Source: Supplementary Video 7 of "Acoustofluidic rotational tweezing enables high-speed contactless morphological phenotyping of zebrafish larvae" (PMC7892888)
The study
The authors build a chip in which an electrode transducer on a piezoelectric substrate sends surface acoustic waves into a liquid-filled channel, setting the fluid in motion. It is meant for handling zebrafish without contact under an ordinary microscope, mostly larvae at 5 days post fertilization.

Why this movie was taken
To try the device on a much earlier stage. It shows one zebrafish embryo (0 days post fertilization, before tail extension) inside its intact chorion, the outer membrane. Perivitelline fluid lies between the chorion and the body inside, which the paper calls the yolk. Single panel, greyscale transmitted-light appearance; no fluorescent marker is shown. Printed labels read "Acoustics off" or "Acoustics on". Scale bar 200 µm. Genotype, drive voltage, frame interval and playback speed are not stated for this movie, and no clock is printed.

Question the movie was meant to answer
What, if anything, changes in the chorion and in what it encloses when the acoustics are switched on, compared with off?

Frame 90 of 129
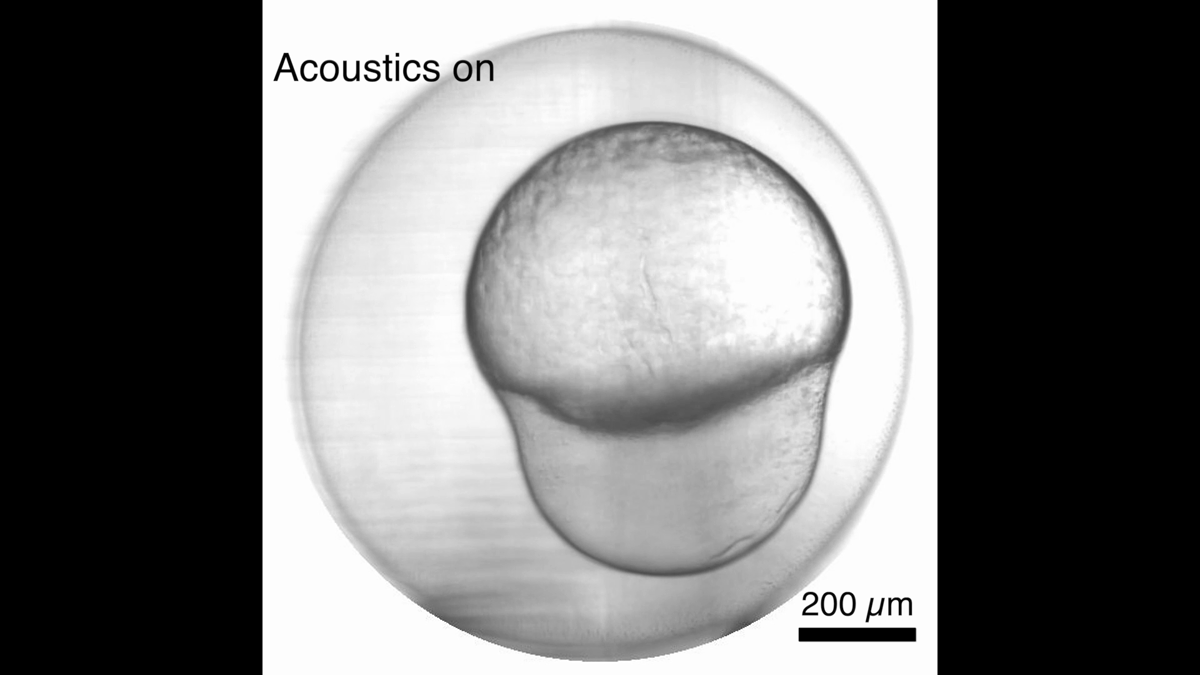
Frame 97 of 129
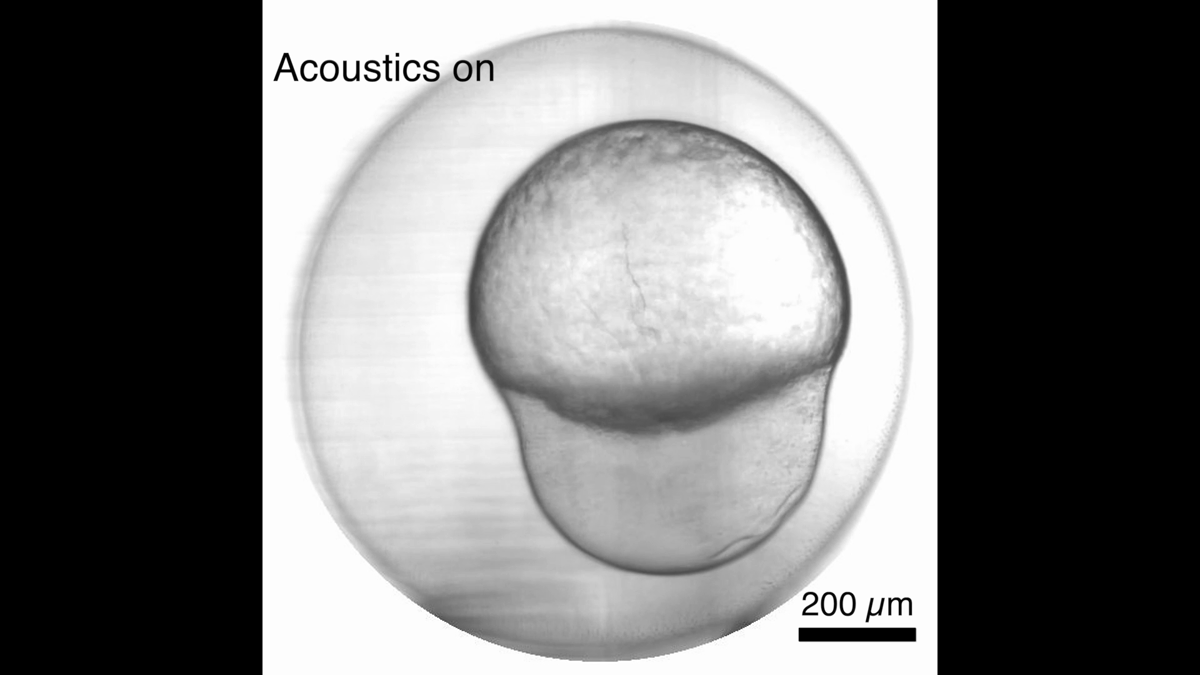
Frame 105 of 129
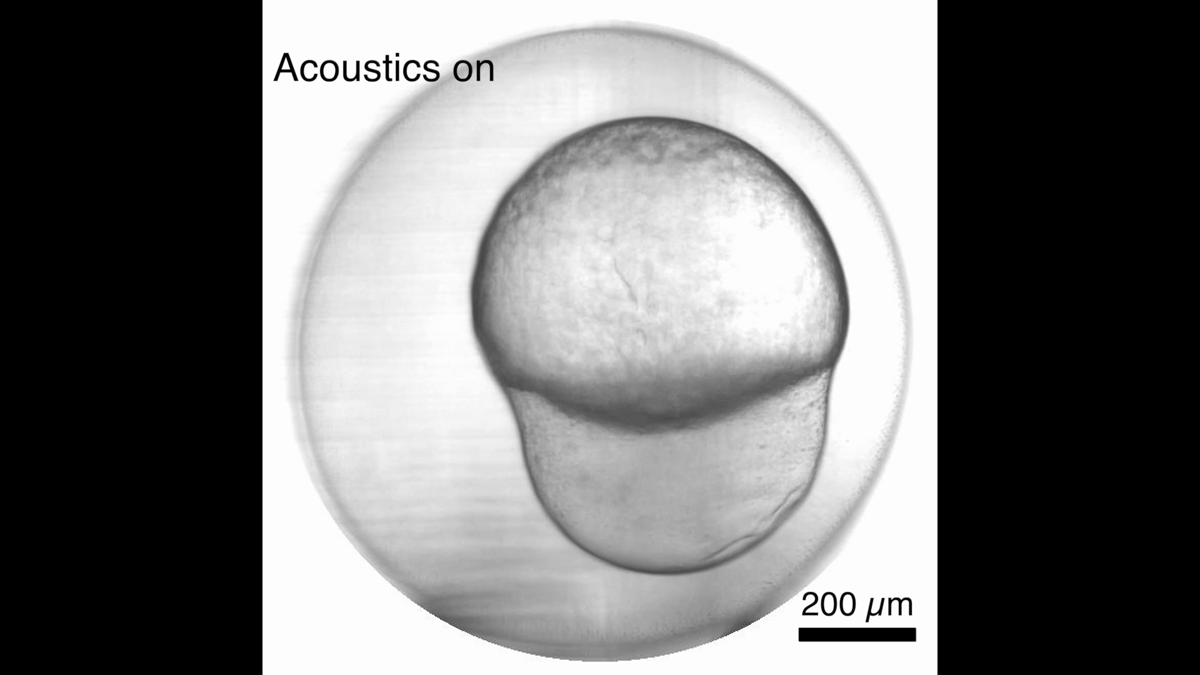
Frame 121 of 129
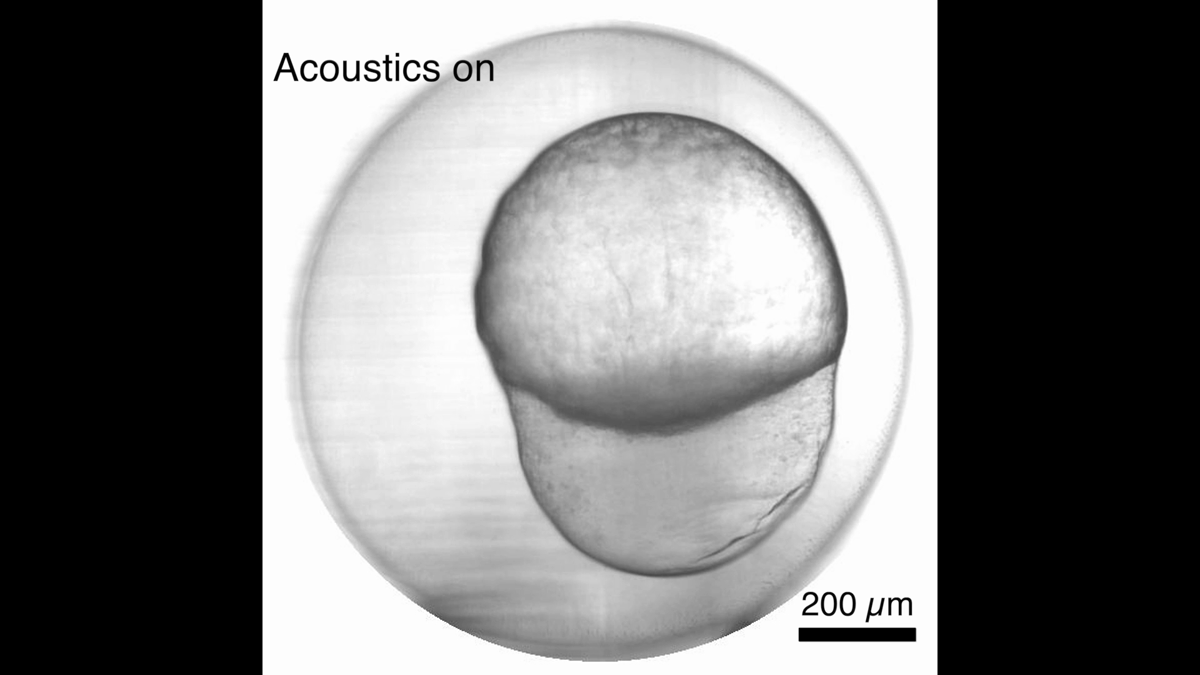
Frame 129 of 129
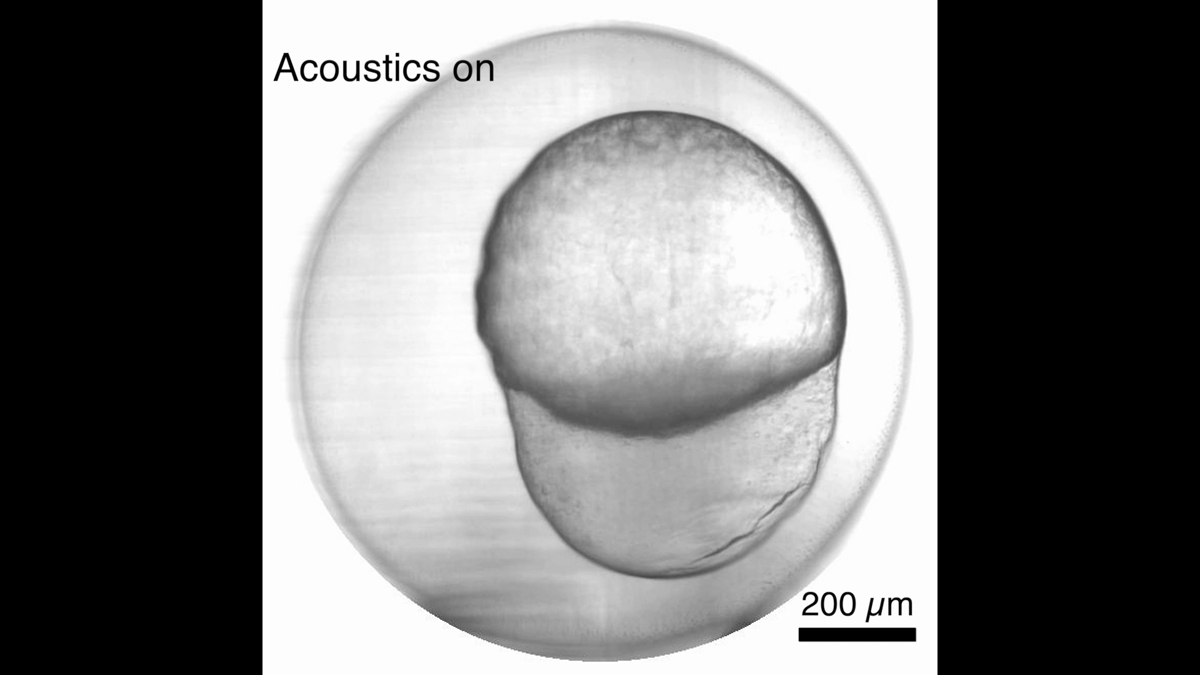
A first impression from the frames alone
One yolk flank becomes lobed while the opposite flank stays smooth. Seen: the yolk outline is smooth on both sides early on, one flank is faintly uneven at about 103-107, and it has several shallow lobes by 114-129; the other flank stays smooth. Inference: surface now at the lobed flank was probably near the opposite profile about half a turn earlier, when that profile was smooth, so new deformation is likelier than old bumps rolling into view. Candidate causes are compression of the yolk cortex by flow, cortical contractility of the egg itself, or early damage from sound, heat or handling. Established: an activated egg has a contractile actomyosin cortex and can deform without being pushed. The movie cannot choose between these.

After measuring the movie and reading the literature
Fish egg surface crumples while sound spins it
In the one egg filmed, within about two seconds of sound-driven spinning inside its shell, a newly fertilised zebrafish egg went from smooth to scalloped on one side of the yolk and creased on the opposite side of the clear cap; the paper does not mention this and the cause is untested.

This rests on one egg in one run, and the test of cause cannot be made from it. The acoustics-off segment is a repeated still, the sound is never switched off again, and no other movie shows this stage.

A newly fertilised zebrafish egg is a soft body: a yolk under a thin contractile cortex, with a clear cap of cytoplasm at one end. Here sound sets the fluid around it moving and it turns inside its shell. The first reader saw one yolk flank become lobed and argued for new deformation.

The lobing is real. Left-flank waviness rises about fivefold, from 0.18 px at switch-on to 0.95 px at the last frame, while the right yolk flank stays at 0.09-0.23 px. Relief reaches about 6 µm, and the chorion moves by no more than a pixel. One correction: the clear cap creases on the opposite side from about frame 78, before the yolk lobes are obvious.

New deformation is likelier than old relief turning into view, but not proven. None of 87 live frames shows lobes of that size on the right profile, and mirrored right profiles carry at most 0.12 of the pattern. The argument needs about half a turn. Mirror-matching outlines and an internal line give that or more; cap surface motion gives only about 175 degrees, which would leave some surface never seen in profile. A faint pattern in phase with the later lobes is also present at switch-on, at about a fifth of the final size.

The supplement supplies a clock. Its Figure 8 shows this egg from 0.0 to 1.0 s, matching frames 43 to about 88-90, so the lobes grow between about 1 and 2 s after switch-on. The figure ends before they are clear. Self-driven shape change in ascidian eggs takes minutes, and first cleavage comes well after the stated ~0.2 hpf. This timing favours mechanical loading, with or without injury, but that is inference: stress, heat, cortex and survival were not measured for eggs.

Whether the ridges ride with the egg or stand still is open, because the movie ends before the lobed surface comes round.

The paper describes only rotation; its health test used larvae. Vesicles deforming in acoustic microstreaming are known. What remains new is one zebrafish egg doing something comparable inside its chorion. The decisive test is several full turns, a switch-off, several eggs, and survival beside unexposed siblings.

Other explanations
1. Pre-existing relief rolling into profile (about 0.12). For: weak pattern at frame 43 in phase with the later lobes; the slow rotation estimate leaves some surface unseen in profile. Against: no right-profile lobes in 87 live frames, mirrored gain at most 0.12.
2. The egg's own actomyosin contraction (about 0.15). For: activated eggs have a contractile cortex (established). Against: the comparable ascidian change takes minutes (3+6+5 min), here about 1 s. A fast triggered contraction is not excluded.
3. Early damage or heating by sound (about 0.2, overlaps mechanical loading). For: yolk and cap both crease and growth continues to the end. Against: no obvious shrinkage or leakage, but no temperature or survival data for eggs.
4. First cleavage furrow (about 0.03): the crease is lateral, jagged and forms in about a second, at a stated ~0.2 hpf, before first cleavage (about 0.75 hpf, established).
5. Imaging artefact (about 0.02): chorion steady, opposite yolk flank smooth under the same tracing.

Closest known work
Nearest opened: PMC4548244 (passages read): lipid vesicles deform and rupture in ultrasound-driven microstreaming, most on the side nearest the bubble. Same: soft membrane-bound body deformed one-sidedly in acoustic flow. Differs: synthetic vesicles, bubble-driven flow. What is left as new: scalloping and creasing of one living zebrafish egg inside its chorion during acoustic rotation, cause untested.
PMC10866705 (passages read): ascidian egg layer buckles after fertilisation under its own cortical flow, over minutes. Same: buckling in a just-fertilised egg. Differs: self-driven, slower, other animal.
PMC7892888 (source, passages read): same egg, rotation only.
PMC10537415 and PMC9576269 (search openings only, not opened): electrorotation of later zebrafish embryos; cells deforming and tank-treading in shear flow.
Nine searches in all gave no report of this in a zebrafish egg; the search covers only titles and abstracts of open papers.

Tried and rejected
Rotation rate from yolk surface kymographs: the fit stuck at its lower speed limit and mixes near, far and internal features. Cap fits in the first and last windows also sit near that limit, so the 175 deg sum is rough. Cap outline rms at frames 121 and 129: tracing jumps across the crease, replaced by ridge count and viewing. Left cap outline rms rose from 0.70 to 1.31 px at frame 90 and fell to 0.87; probably overall shape turning, not examined further. Automated body length: unreliable top-edge detection. Two of four internal-line tracks jumped to other features. Silhouette area: bottom edge unreliable. Lobe spacing against a sound wavelength: uneven, no match claimed. Matching-latitude hint on the right flank: tested, gain at most 0.12.

